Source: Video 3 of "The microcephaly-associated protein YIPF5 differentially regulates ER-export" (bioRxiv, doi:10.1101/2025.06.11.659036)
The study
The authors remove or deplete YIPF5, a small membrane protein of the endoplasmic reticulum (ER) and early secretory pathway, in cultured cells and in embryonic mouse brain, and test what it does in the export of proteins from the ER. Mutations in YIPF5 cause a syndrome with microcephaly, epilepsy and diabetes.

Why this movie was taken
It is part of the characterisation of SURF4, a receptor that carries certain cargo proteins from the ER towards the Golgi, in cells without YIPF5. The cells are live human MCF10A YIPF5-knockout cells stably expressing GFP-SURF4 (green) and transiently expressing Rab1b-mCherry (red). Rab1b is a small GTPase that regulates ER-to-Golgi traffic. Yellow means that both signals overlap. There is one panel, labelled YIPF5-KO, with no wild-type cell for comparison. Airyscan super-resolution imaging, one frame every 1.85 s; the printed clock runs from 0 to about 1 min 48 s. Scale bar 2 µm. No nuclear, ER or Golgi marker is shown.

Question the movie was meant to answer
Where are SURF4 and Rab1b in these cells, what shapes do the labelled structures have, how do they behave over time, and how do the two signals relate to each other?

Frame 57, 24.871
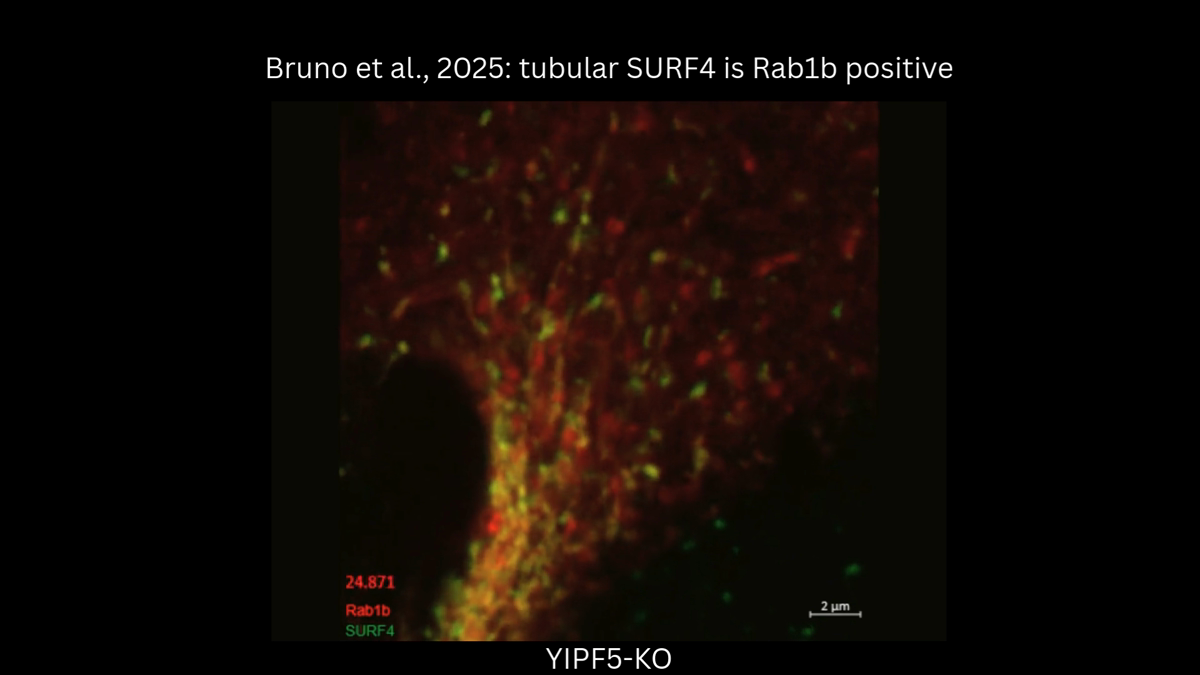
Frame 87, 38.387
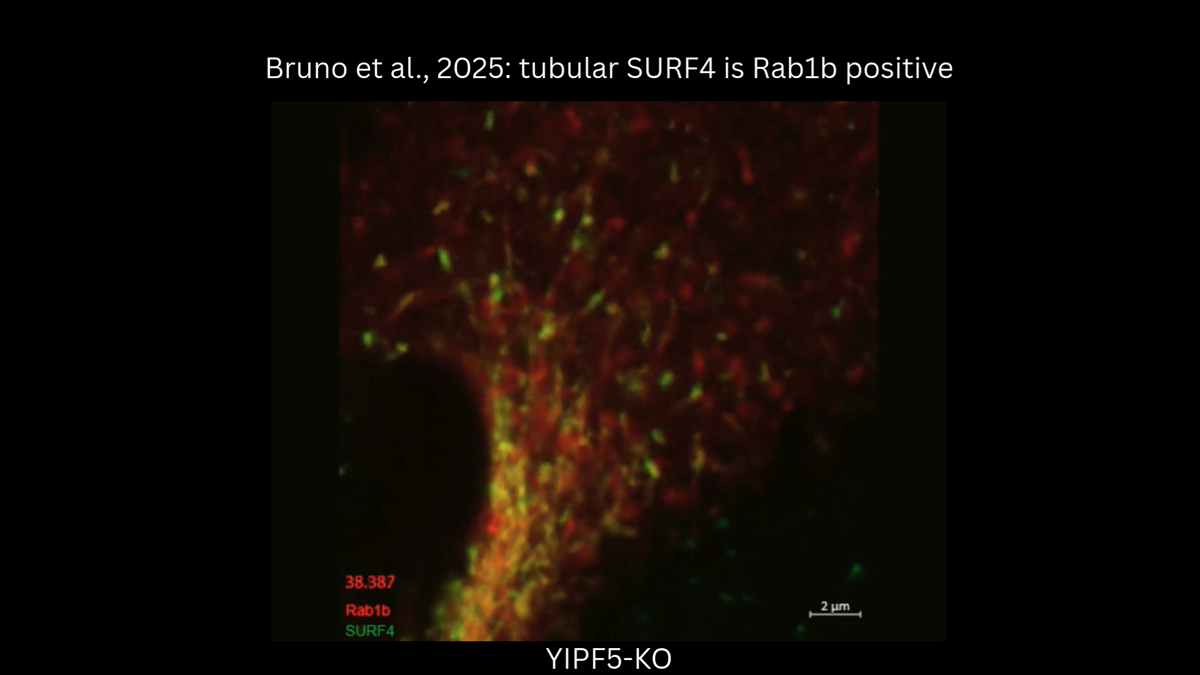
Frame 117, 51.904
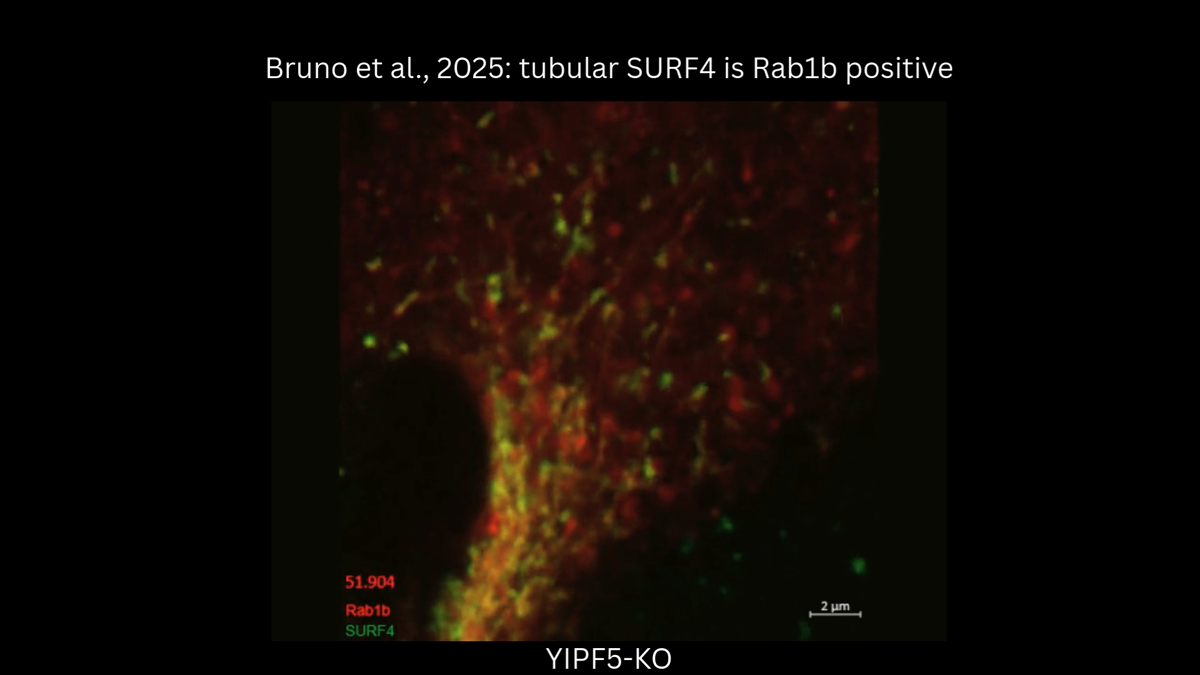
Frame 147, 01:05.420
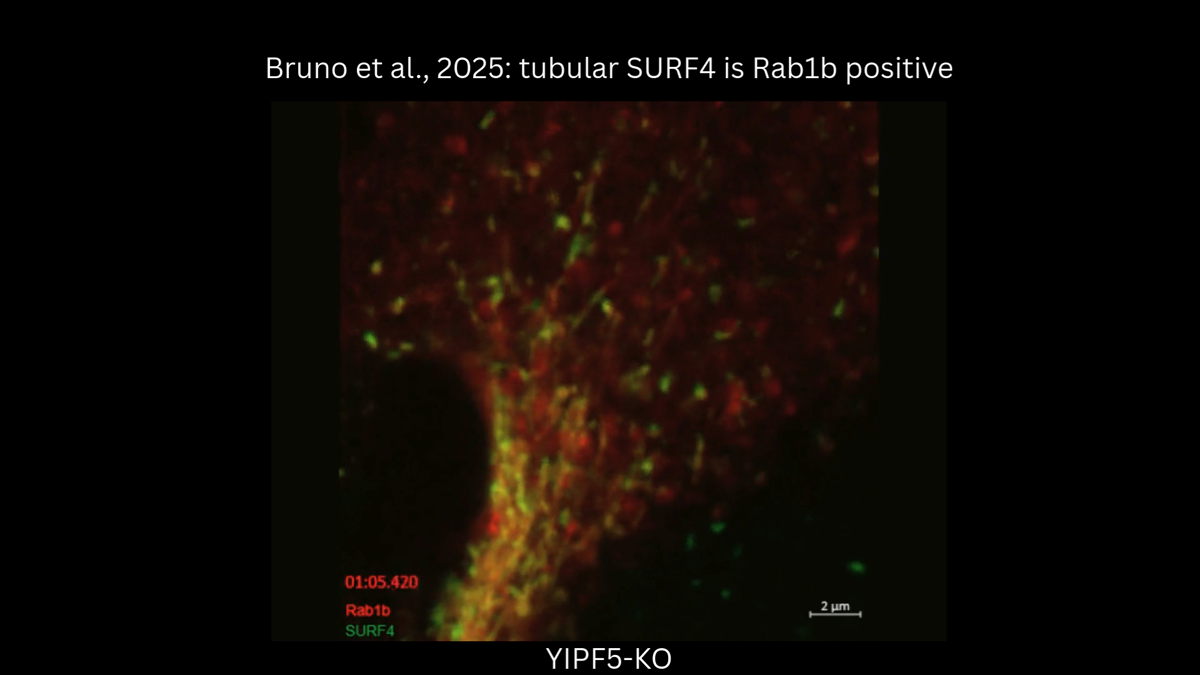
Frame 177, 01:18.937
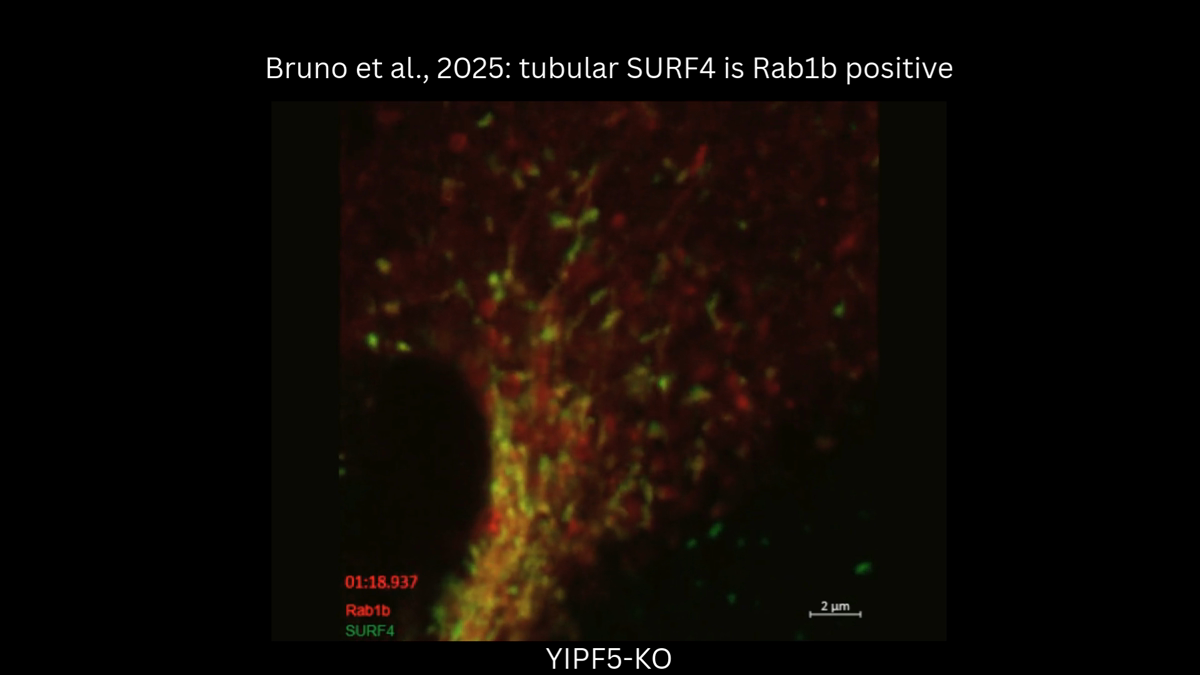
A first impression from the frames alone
A vacated SURF4 site appears to be reoccupied at nearly the same place. Frames: the irregular SURF4/Rab1b membrane gathers into a bright compact body by about 18-24 s, stays until about 68 s, and is then drawn out as a tubule toward the cell edge. From about 92 s a SURF4 body is again visible close to the old place, and by 101-106 s it is compact and bright, within a few tenths of a micrometre of its first position. The notes describe the departure but not this return. Knowledge: ER exit sites are long-lived and release carriers repeatedly. Inference: the carrier may have left while a fixed site remained and refilled in about 30 s, which would separate site from carrier. A retracted tubule or a passing neighbour could give the same picture.

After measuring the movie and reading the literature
Departed membrane probably slides back; no refilling shown
In one event, a bright SURF4 membrane body shot out of its place as a short tubule, and about half of its signal then appeared to slide back to the same spot within about 30 seconds of clock time, so the reappearing body is better explained as returning membrane than as an empty site filling up again.

What could not be tested comes first: no exit-site marker, one optical plane, one event. Whether a fixed exit site lies under this spot is therefore open.

The reader saw a bright SURF4 body leave and a body later stand in nearly the same place, and proposed refilling. The first half holds; the second is not supported.

The body sits near (651,471) until about 67.5 s on the clock. Within about three images its peak moves 1.6 µm toward the cell edge and becomes a tubule. SURF4 at the old place falls from 114 to 21 grey levels, cytoplasm level, and is 72 at about 100 s. Drift and bleaching are too small to matter.

In 1 of 1 event tracked, the gap is filled by movement. The kymograph shows the near part of the tubule sloping back between about 78 and 100 s. Backward tracking at thresholds 40 and 50 leads from the late body to the tubule, 0.83 µm away at 77 s. Pictures show tubule, oblique rod, hook, round body. About half of the signal returns, and the site and middle boxes together stay at 5.4-6.8k over the last part of the return. Refilling should grow in place.

Several measurements go against this reading. At frames 205-207 overlap is 0.60, 0.42 and 0.03 at rising thresholds, so the strictest track is in effect broken there, and a neighbour could have taken over. Thresholded signal rises after that step, which compaction or added SURF4 could cause. Box sums before departure vary from 7.5k to 15.1k, so "half" is approximate. SURF4 at the site reached background, so no anchor is visible. I hold the return at about 85%.

Elsewhere, 0 of 2 other movies gave a clear repeat of either refilling or sliding back. Inspected hits are mostly bodies wobbling or passing, in wild-type and knockout cells. One more Video 3 site goes dark for about 27 s and recovers in place without visible sliding at the images sampled; it was not tracked and could be refilling, refocusing or a neighbour. A Sec24C-marked Video 2 site is ambiguous.

The paper reports dynamic tubules from exit sites with COPII staying behind, not this return, in what I read. The nearest work opened shows Rab1b leaving with cargo from a persistent coat site. What is left is a single partial return, of low interest.

Clock and legend disagree (0.54 against 1.85 s per image), so times carry a possible factor of 3.4.

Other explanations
1. A fixed site emptied and refilled from the ER (the reader's reading). For: return to within 0.1 µm; coat sites persist after cargo leaves; thresholded signal rises after frame 205; one other Video 3 site recovers in place without visible sliding. Against: here the signal arrives by moving in from the tubule, and site + middle boxes do not grow. A small contribution is not excluded. About 5%.
2. A neighbour took over at frames 203-207. For: overlap 0.03 at threshold 60, fading yellow spot next to it, dense field, wobbling and passing bodies elsewhere including WT. Against: overlap at the lower thresholds; the left-hand strand stays separate. About 8%.
3. Drift, focus, bleaching, repeated frames. Drift, bleaching and repeats measured and rejected; a local move in depth cannot be tested in one plane. About 2%.

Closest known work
Nearest, PMC7390636 (opened in passages; Westrate et al. 2020): cargo and Rab1b leave an exit site together while Sec24D stays, in a fixed ROI (Rab1b: 16 events, 9 cells). Same: Rab1-marked membrane leaves a fixed place. Differs: coat marker present and synchronous release; no return in the passages read. Left as new: one event in which part of the membrane seems to come back, in a YIPF5-KO cell.
PMC4976911 (opened in passages): Rab1b on mobile puncta and tubules, some Rab1b/p115 puncta stable >6 min; no departure-and-return in the passages read.
PMC4021352 (opened in passages): motors shape ER-to-Golgi carriers; longitudinal tension proposed to aid scission.
PMC9585722 (opened in passages): cites Weigel 2021 and Shomron 2021 for exit-site tubules with COPII at the neck.
PMC8054201 (Shomron) not in the open collection. Yan 2022 known only through the source paper.

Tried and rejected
A check (stable-site screen, Video 3) did not list the known event, so its silence counts for nothing; it did list two sites that recovered, (716,284) to 0.60 and (611,302) to 0.79; the second was not inspected. A check (dip-and-recover test) finds the known event, but also wobbling and passing bodies, so it cannot show refilling alone. Video 2 site beside Sec24C: SURF4 peak 182 at image 46, 86 at 49, 151 at 56, but red and green jump together at image 47 and it never empties; ambiguous, not counted. Not run, as the call budget was spent: image-by-image tracks of (716,286) and (611,302) in Video 3. Drift, bleaching and duplicates measured and rejected as causes.

